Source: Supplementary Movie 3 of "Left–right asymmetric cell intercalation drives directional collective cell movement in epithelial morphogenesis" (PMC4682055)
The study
The authors image living Drosophila male pupae to study the A8 tergite, a ring of epithelium around the genitalia, which turn through 360° during metamorphosis. They combine live imaging, gene knockdown and computer simulation to ask how cells in this epithelium behave.

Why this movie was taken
It is the control, for comparison with a myosin II knockdown. The flies carry DE-Cad::GFP, a knock-in that labels E-cadherin at cell boundaries (white/grey). Coloured lines are drawn by the authors on boundaries they chose to follow, by angle θ to the anterior–posterior axis: cyan, -90° to 0°; magenta, 0° to 90°. Single panel, projected confocal images, 20× objective, anterior up. There are 26 frames, stated to be 2 min apart (50 min in total if so); the printed clock runs from 00:00 to 00:25 without units, which does not match if read as hours:minutes. Pupal age is not stated for this movie and there is no scale bar.

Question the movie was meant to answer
What happens over time to the marked cell boundaries and the cells around them, and does it relate to boundary angle?

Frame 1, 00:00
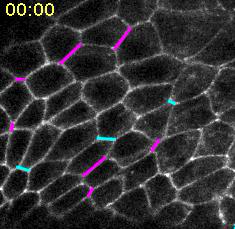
The A8 tergite is a one-cell-thick epithelium ringing the male genitalia, and it must stay sealed while its cells accommodate the 360° turn. E-cadherin, reported here by DE-Cad::GFP, clips neighbouring cells together at adherens junctions, which are anchored to cortical actin. In other epithelia, myosin II pulling on that actin shortens selected junctions until four cells meet; a new junction then grows in another direction, so cells swap neighbours without the sheet tearing. If such swaps are biased by junction angle, they could move the tissue in one direction. This control tests whether junction behaviour depends on angle when myosin II is intact.

At the start the sheet is intact: E-cadherin traces continuous outlines around closely packed polygonal cells, with no gaps. Many cells are stretched along a shared oblique axis, closer to the positive-angle class, so the tissue is already anisotropic, whether from external pull or from its own contractility. Larger, fainter-edged cells lie toward the anterior on one side. Most cells meet at three-way vertices, but a few vertices are crowded and may be exchanging neighbours. The marked junctions range from long to very short; one frame cannot say which are shrinking or growing, and because the authors chose them, their numbers do not show a bias.

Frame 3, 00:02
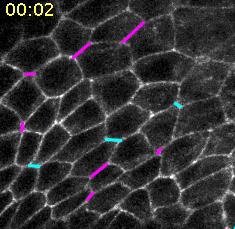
The epithelium is remodelling selected adherens junctions while the sheet flows, and the clearest change is shortening of a positive-angle junction. That junction, mid-sheet among the elongated cells on the side the sheet is moving toward, falls to roughly half its length, mostly in the first step, bringing the two cells at its ends closer to contact. Two longer positive-angle junctions shorten more modestly. Other positive-angle junctions hold or lengthen slightly, and the negative-angle ones show no sustained trend, so angle alone does not yet predict behaviour.

Myosin II pulling on cortical actin could drive this shortening, but myosin is not imaged, and tension from the surrounding tissue could contribute. No marked junction has yet completed a neighbour exchange. The crowded vertex among the smaller cells also remains unresolved, although its cells change shape.

Anterior cells shift sideways more than posterior ones, so the sheet deforms rather than merely drifting as a block. E-cadherin outlines stay continuous throughout, showing that adhesion persists during the remodelling.

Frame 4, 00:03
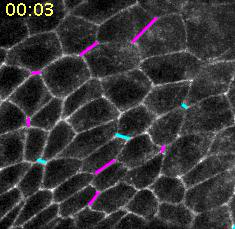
The epithelium is now deforming junctions of both angle classes, so shortening is not confined to positive angles. All three readily visible negative-angle junctions shorten: the one among the small posterior-flank cells by about a quarter, the other two by slightly less than a fifth. The cell anterior to the mid-sheet one narrows while that cell's flank neighbour elongates, so the change belongs to a local redistribution of cell shape. Among positive-angle junctions, the most posterior one lengthens by about two-fifths and the long anterior one also extends, while several others shorten slightly. The short mid-sheet junction turns steeper but does not collapse.

These reversals probably reflect fluctuating actomyosin pull combined with shear, because cells anterior to and around mid-sheet slide sideways farther than many posterior cells. One interval cannot separate contraction from passive deformation or establish an angle bias. The crowded vertex stays unresolved, no marked junction completes an exchange, and E-cadherin outlines remain connected as the sheet moves.

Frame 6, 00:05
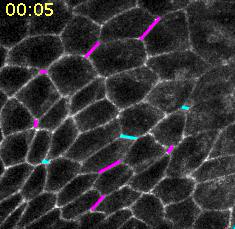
The epithelium is sorting marked junctions by individual behaviour rather than by angle class. The negative-angle junction among the small posterior-flank cells shortens over two steps to roughly 70% of its length, bringing its end vertices together, while the unmarked boundary beside it lengthens. The cell anterior to it stays narrow and leans over. This could be an approach to neighbour exchange, but no new contact has formed.

The mid-sheet negative-angle junction re-extends by about a sixth, so its earlier loss looks like a reversible fluctuation rather than the start of collapse. Positive-angle junctions divide too: the long anterior one shortens steadily (its ends were blurry before), whereas the most posterior one stretches, then partly recoils.

Neighbouring cells again shift sideways by unequal amounts. Such shear could stretch some junctions and compress others, while fluctuating myosin II pull, not imaged here, probably adds the reversals. The E-cadherin network remains connected, so the sheet deforms without visible gaps.

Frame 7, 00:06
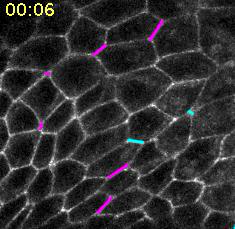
The epithelium has brought the negative-angle junction among the small posterior-flank cells to near-complete collapse, supporting the earlier idea that it was heading for a neighbour exchange. Its four surrounding cells now converge on one bright, knotted E-cadherin point, and the authors no longer mark a boundary there. E-cadherin probably concentrates at this point because shortening packs junctional material into less membrane. No new contact has clearly grown out, so the exchange is only half done.

The short positive-angle junction posterior to the mid-sheet negative one also loses its mark as its cells draw into a tight meeting point, though less sharply resolved. One loss in each class shows no angle bias.

Elsewhere, the two long anterior positive-angle junctions shorten by about a sixth, while the most posterior one lengthens by about a tenth. Anterior and posterior cells slide sideways by similar amounts and only mid-sheet cells lag slightly, so a front-to-back difference in sliding cannot explain these collapses; local actomyosin contraction is the likelier cause, though myosin is not imaged. E-cadherin outlines stay connected around both collapse sites.

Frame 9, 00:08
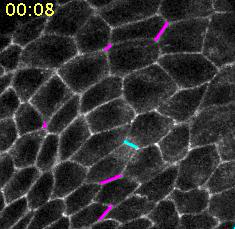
The epithelium collapses one more marked junction of each class and has begun growing replacement contacts at two negative-angle sites. The short positive-angle junction on the flank toward mid-anterior loses its mark as its four cells draw into a tight meeting point. The negative-angle junction between the larger, faint-edged cells also goes; by the end of the interval a short positive-angle contact has opened across it. So far two of seven positive and two of three negative junctions have been lost, which shows no positive-angle bias.

At the earlier negative-angle collapse point, the E-cadherin knot draws out into a short oblique line, probably a new contact between the narrow cell and its posterior neighbour. It too lies at a positive angle, so both sites are exchanging one orientation for the other.

Among remaining positive-angle junctions, the anterior one nearer the flank halves, almost all in the first step, and the steeper one among smaller cells shrinks. The mid-sheet negative-angle junction keeps its length but turns steeper, while the positive-angle one posterior to it flattens. Rotation without collapse fits shear, as anterior-flank cells slide sideways while nearby posterior cells barely do. Diffuse signal brightens beside the mid-sheet junction; its source is unclear.

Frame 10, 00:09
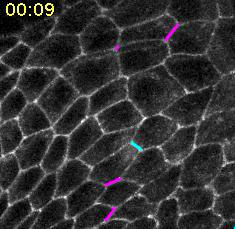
The epithelium collapses another positive-angle junction while lengthening a replacement contact nearby. The steep junction among the smaller flank cells vanishes: the cell anterior to it and the cell posterior to it now touch at one sharp E-cadherin vertex, with the two cells it separated on either side. This four-cell point is the midpoint of a neighbour exchange; no new junction has grown from it yet. At the posterior-flank site, by contrast, the new positive-angle contact between the narrow cell and its posterior neighbour lengthens by about half and is about as long as the junction it replaces, so that exchange is complete.

The elongated cell beside the four-cell vertex also changes at its anterior end, where its short, unmarked contact with a larger cell nearly doubles; one step cannot tell growth from fluctuation.

The two posterior positive-angle junctions shorten by about a fifth and the tiny anterior one shrinks further, but the longest holds. The mid-sheet negative-angle junction barely shortens while turning steeper. Three of seven positive and two of three negative junctions have now gone, so this set shows no preferential positive-angle loss. Anterior cells slide farthest, so shear probably reorients junctions while actomyosin, unseen here, may drive the collapses.

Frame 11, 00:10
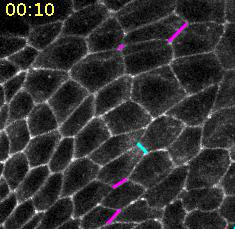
The epithelium loses no further marked junctions in this interval, but collapse pauses while neighbour exchange goes on: new contacts lengthen at three earlier sites. The positive-angle contacts that replaced the two lost negative-angle junctions both extend. Where the short positive-angle junction vanished first, the rounded cell anterior to it and the cell posterior to it now share a short contact lying almost across the anterior–posterior axis. At the mid-anterior flank point, the four-cell vertex splits into two joined by a short, steep contact.

The longest positive-angle junction, at the anterior, re-extends by about a fifth, and the most posterior one by about a tenth, so these boundaries still fluctuate instead of shortening steadily. The mid-sheet negative-angle junction turns slightly steeper at constant length, which fits rotation better than contraction.

At the anterior end of the elongated flank cell, its unmarked contact with the larger cell falls to less than half its length, so its earlier doubling was transient. The four-cell vertex at that cell's other end has grown no clear new contact; perhaps balanced tension holds it there. Flank cells, anterior and posterior, now move sideways by similar amounts, so the anterior lead is weaker here.

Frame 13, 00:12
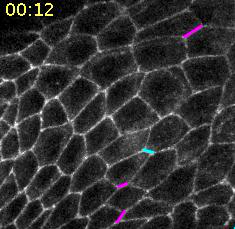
The epithelium resumes junction loss after its brief pause: the tiny anterior positive-angle junction loses its mark in the first step, and its four surrounding cells draw into a tight meeting point with no clear new contact. The three remaining positive-angle junctions shorten too. The mid-posterior one declines steadily by about a quarter, whereas the most posterior and longest anterior ones hold before losing roughly a fifth.

The mid-sheet negative-angle junction also shortens by about a fifth and swings flatter, reversing its earlier steepening. Anterior cells still slide farther than mid-sheet cells, a shear that should steepen this junction, so simple shear does not explain its rotation; local pull probably contributes.

The contacts that replaced the two lost negative-angle junctions keep growing, each by a quarter to a third, so those exchanges are sustained. Beside the stalled flank vertex, the rounded cell's outline shrinks while its posterior neighbour expands, suggesting that cells redistribute apical area even without completing an exchange. The short contact at the elongated cell's anterior end lengthens again, confirming fluctuation. Four of seven positive and two of three negative junctions have now gone, so neither class is clearly favoured in this chosen set.

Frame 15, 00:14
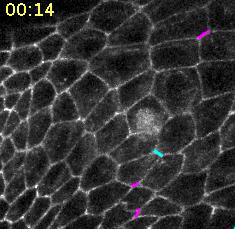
The epithelium keeps contracting its remaining positive-angle junctions without losing any, while two earlier collapse points begin to open. The longest anterior junction and the most posterior one each drop by about a third, almost entirely in the first step before stalling; the mid-posterior one shrinks gradually by about a fifth. Such a drop and pause would fit pulsed actomyosin pull, though myosin is not imaged. The mid-sheet negative-angle junction ends near its starting length but steepens in the second step. Anterior-flank cells again outrun mid-sheet cells, so shear could explain that rotation this time.

At the anterior site where the tiny positive-angle junction vanished, the meeting point separates into two vertices joined by a very short negative-angle line, probably the start of a new contact. The stalled four-cell flank vertex likewise shows two closely spaced E-cadherin spots, perhaps the start of a contact between its anterior and posterior cells.

The diffuse bright patch crosses from the cell beside the mid-sheet junction, over their shared boundary, into the next cell anteriorly. Crossing a boundary fits a mobile body above or below the sheet, possibly a haemocyte, better than apical membrane of one cell.

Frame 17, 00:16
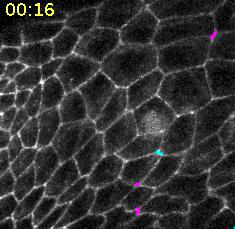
The epithelium now appears to complete a neighbour exchange at the stalled flank vertex. The two E-cadherin spots separate, mostly in the second step, and the short line between them roughly doubles in length. This new contact joins the anterior and posterior cells and parts the rounded cell from the elongated one. It lies at a negative angle, across the lost positive-angle junction, so the exchange replaces one orientation with the other. The anterior site where the tiny positive-angle junction vanished is following the same course: its short negative-angle contact lengthens by about half.

All four marked junctions also shorten, the longest anterior one by more than a third and the others by about a fifth to a quarter. The longest anterior and mid-sheet ones change mainly in the first step, the most posterior one gradually. The negative-angle mid-sheet junction takes part and flattens again, although anterior cells still outrun it. Local contraction, probably actomyosin-driven, therefore fits better than shear alone.

The diffuse bright patch shrinks and stays within the outline of one cell here, so an origin within that cell remains possible alongside a body outside the sheet.

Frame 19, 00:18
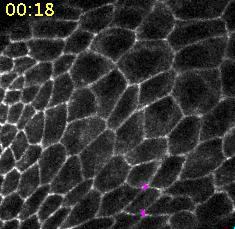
The epithelium now brings junctions of both angle classes to collapse and consolidates two neighbour exchanges that replace positive-angle junctions with negative-angle contacts. At the anterior site the new contact nearly doubles, almost all in the first step; at the flank vertex the contact between the anterior and posterior cells lengthens by about a third, mostly in the second. Both exchanges look sustained, not brief fluctuations.

The longest-lasting anterior positive-angle junction loses its mark first, its four cells meeting at a point with no clear new contact. The mid-sheet negative-angle junction follows in the second step, and a short positive-angle line appears there, probably a new contact between the anterior-side cell and its diagonal posterior neighbour. The two posterior positive-angle junctions shrink further but persist. All three negative-angle junctions have now collapsed, against five of seven positive ones.

At the mid-anterior flank site the short, steep contact that had opened shrinks back toward a single point in the second step, so a new contact can also fail. Anterior cells move about twice as far sideways as posterior ones, so shear accompanies the inferred actomyosin contraction.

The diffuse patch fades to near background, which again fits a body outside the sheet or a focus change.

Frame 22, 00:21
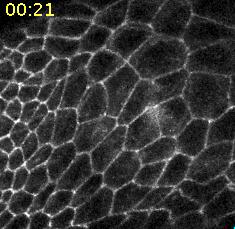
The epithelium finishes collapsing the last two clearly marked junctions, both positive-angle and posterior: the most posterior goes in the first step, the mid-posterior in the second. Cells around each site draw together without a clear new contact, so neither exchange is visibly complete. At the mid-sheet site, by contrast, the new positive-angle contact that replaced the negative-angle junction lengthens by over half, confirming that exchange. Since every clearly marked junction has now vanished, the authors probably chose ones that would disappear. Any angle bias would then lie in the positive-angle majority, not in different fates.

Four large cells toward the anterior flank meet again at a single point, where the flank junction collapsed earlier and a short contact opened and closed. The last anterior collapse site slides out of view, so its outcome cannot be followed.

On the anterior flank, a slender cell narrows while its neighbour broadens, mostly in the last step. Apical area is therefore still being redistributed as the sheet slides, with anterior cells only modestly ahead.

A diffuse bright patch reappears across several mid-sheet cells, favouring something outside the sheet or a focus change. It blurs contacts there, leaving their remodelling uncertain.

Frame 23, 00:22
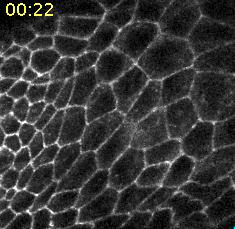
The epithelium keeps redistributing apical area after the chosen junctions have gone, most clearly among small cells on the anterior flank. There, a flattened cell loses perhaps a third of its outline as its E-cadherin-labelled sides draw in, while the slender cell posterior to it keeps almost the same width. Local apical contraction could do this, as could crowding by the neighbours. Neither cell disappears, so extrusion should not be inferred.

More posteriorly, an unmarked contact running nearly anterior–posterior lengthens by about a third, so growth accompanies shrinkage. The large cells toward the anterior flank still meet at a four-cell point, and the mid-posterior collapse site also stays a single meeting point. Anterior cells again slide about twice as far as posterior ones, restoring the shear that had weakened.

The diffuse patch fades and shifts against the cells' movement, uncovering continuous contacts where it had blurred them. This further favours something outside the sheet or a focus change over local junction loss.

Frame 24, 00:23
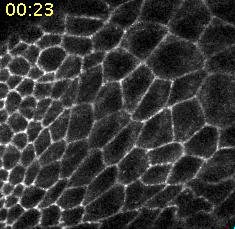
The epithelium continues to redistribute apical area, with small changes in this single step. On the anterior flank, the flattened cell neither shrinks further nor recovers. The slender cell beside it may widen slightly, but its side contacts are too faint to measure. Persistence of both cells fits crowding or local contraction better than departure from the sheet.

More posteriorly, a mid-sheet cell loses roughly a fifth of its outline. Its neighbours on the flank side move sideways and anteriorly, while its opposite side barely moves, so tissue compression may contribute alongside any actomyosin pull. Posterior-flank cells now match the anterior ones sideways, again weakening the anterior lead.

The large cells toward the anterior flank still share their four-cell point. The diffuse patch has gone and sharp E-cadherin contacts lie where it was, so those junctions had persisted. Slender flank cells show fainter side contacts but a bright anterior border, perhaps a change in focus or surface tilt.

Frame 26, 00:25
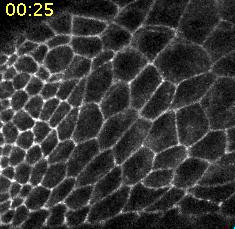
The epithelium ends the movie still redistributing apical area inside a sealed sheet. Mid-sheet, the elongated cell posterior to the large anterior group shortens by roughly a sixth, while its neighbour away from the flank broadens, with no obvious exchange between them. Flank and mid-sheet cells slide about twice as far sideways as the posterior cells ahead of them, so tissue may pile up there; compression could contribute alongside actomyosin pull.

The slender flank cells regain clear E-cadherin sides, mainly in the first step, as their bright anterior border dims. This supports a focus or tilt change rather than adhesion loss. The flattened cell nearby stays squeezed but does not disappear.

The large cells toward the anterior flank and those at the mid-posterior site still share four-cell points, so collapse can outlast the recording without resolution. Overall, all clearly marked junctions of both classes vanished. Two positive-angle ones gave way to negative-angle contacts, all three negative-angle ones to positive-angle contacts, and one positive-angle one to a contact nearly across the axis. Exchange therefore runs in both directions here, and the hand-picked set cannot measure a bias or establish myosin's role.

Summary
The A8 epithelium moves as a continuous sheet because E-cadherin junctions hold its cells together while individual contacts shorten, vanish and are replaced. At 00:00 the elongated cells share an oblique, positive-angle axis. They slide sideways throughout, anterior ones about 1.6 times as far as posterior ones overall, though the lead varies from none to more than twofold. Marked junctions shrink in fits and starts, with partial re-lengthening that fits pulsed actomyosin pull, although myosin is not imaged. One junction of each class is gone by 00:06 and another of each by 00:08; positive-angle ones follow at 00:09, 00:11 and 00:17, the last negative-angle one at 00:18, and the last two, posterior and positive-angle, at 00:19 and 00:20. Six sites then grow clear new contacts, so neighbour exchange, not just collapse, is common. Apical areas keep changing to 00:25, without visible gaps. The clock advances one unit per frame, so these 26 frames span about 50 minutes at the stated interval.

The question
Partly answered. The marked boundaries shorten until their end vertices meet and the surrounding cells converge on four-cell points. Of ten clearly readable at 00:00, seven are positive-angle and three negative-angle, and none remains by 00:20. All three negative-angle junctions are replaced by positive-angle contacts, growing from about 00:07–00:08 at two sites and from 00:18 at the third. Two positive-angle ones are replaced by negative-angle contacts, from about 00:14 to 00:18, and one by a contact nearly across the anterior–posterior axis, clear by 00:10. The other four positive sites stay at a four-cell point, are unclear, or leave the view. Fate therefore does not differ by class; the positive-angle majority fits an angle bias, but the authors chose these boundaries. Later modelling work on this tissue reports that most remodelled boundaries are right-oblique and accumulate myosin II [PMC5516087]; this movie alone cannot show that. In the companion knockdown movie, six marked boundaries (three per class) also vanish, yet the sheet moves only about a tenth as far, which suggests myosin II matters for the movement, though one movie each is weak evidence.

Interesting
Positive-angle junctions vanish against the apparent shear. Faster anterior sliding should stretch this diagonal and shorten the other, so shear could help negative-angle losses and the growth of positive-angle contacts, but not positive-angle collapse; active contraction fits better there. I am moderately confident: another control movie shows no anterior lead, so curvature or viewing position may contribute. Laser cuts at both angles, with myosin imaging and strain maps, would test it.

Four-cell points differ in how fast they resolve. The posterior-flank one opens within about two frames, and another flank vertex waits from 00:09 until about 00:14. The mid-anterior flank one opens a short contact around 00:10, closes it again by about 00:18–00:19, and stays a point to the end. In other work, transiently stable fourfold vertices often hinder exchange [PMC11500814], and in the germband, inhibiting contractility around such vertices disrupts new contact assembly [PMC4775222]. Contact growth may therefore be a separate, rate-limiting step here; imaging myosin around stalled vertices, or perturbing it locally, could test this.

Small, densely outlined cells enter on the trailing flank by about 00:14; median outline area there at 00:25 is less than half that at 00:10. They could be a distinct population or a region with a different packing state. The size difference is clear, but its meaning is uncertain and surface tilt may exaggerate it. Lineage markers and curvature-corrected area measurements would distinguish these.

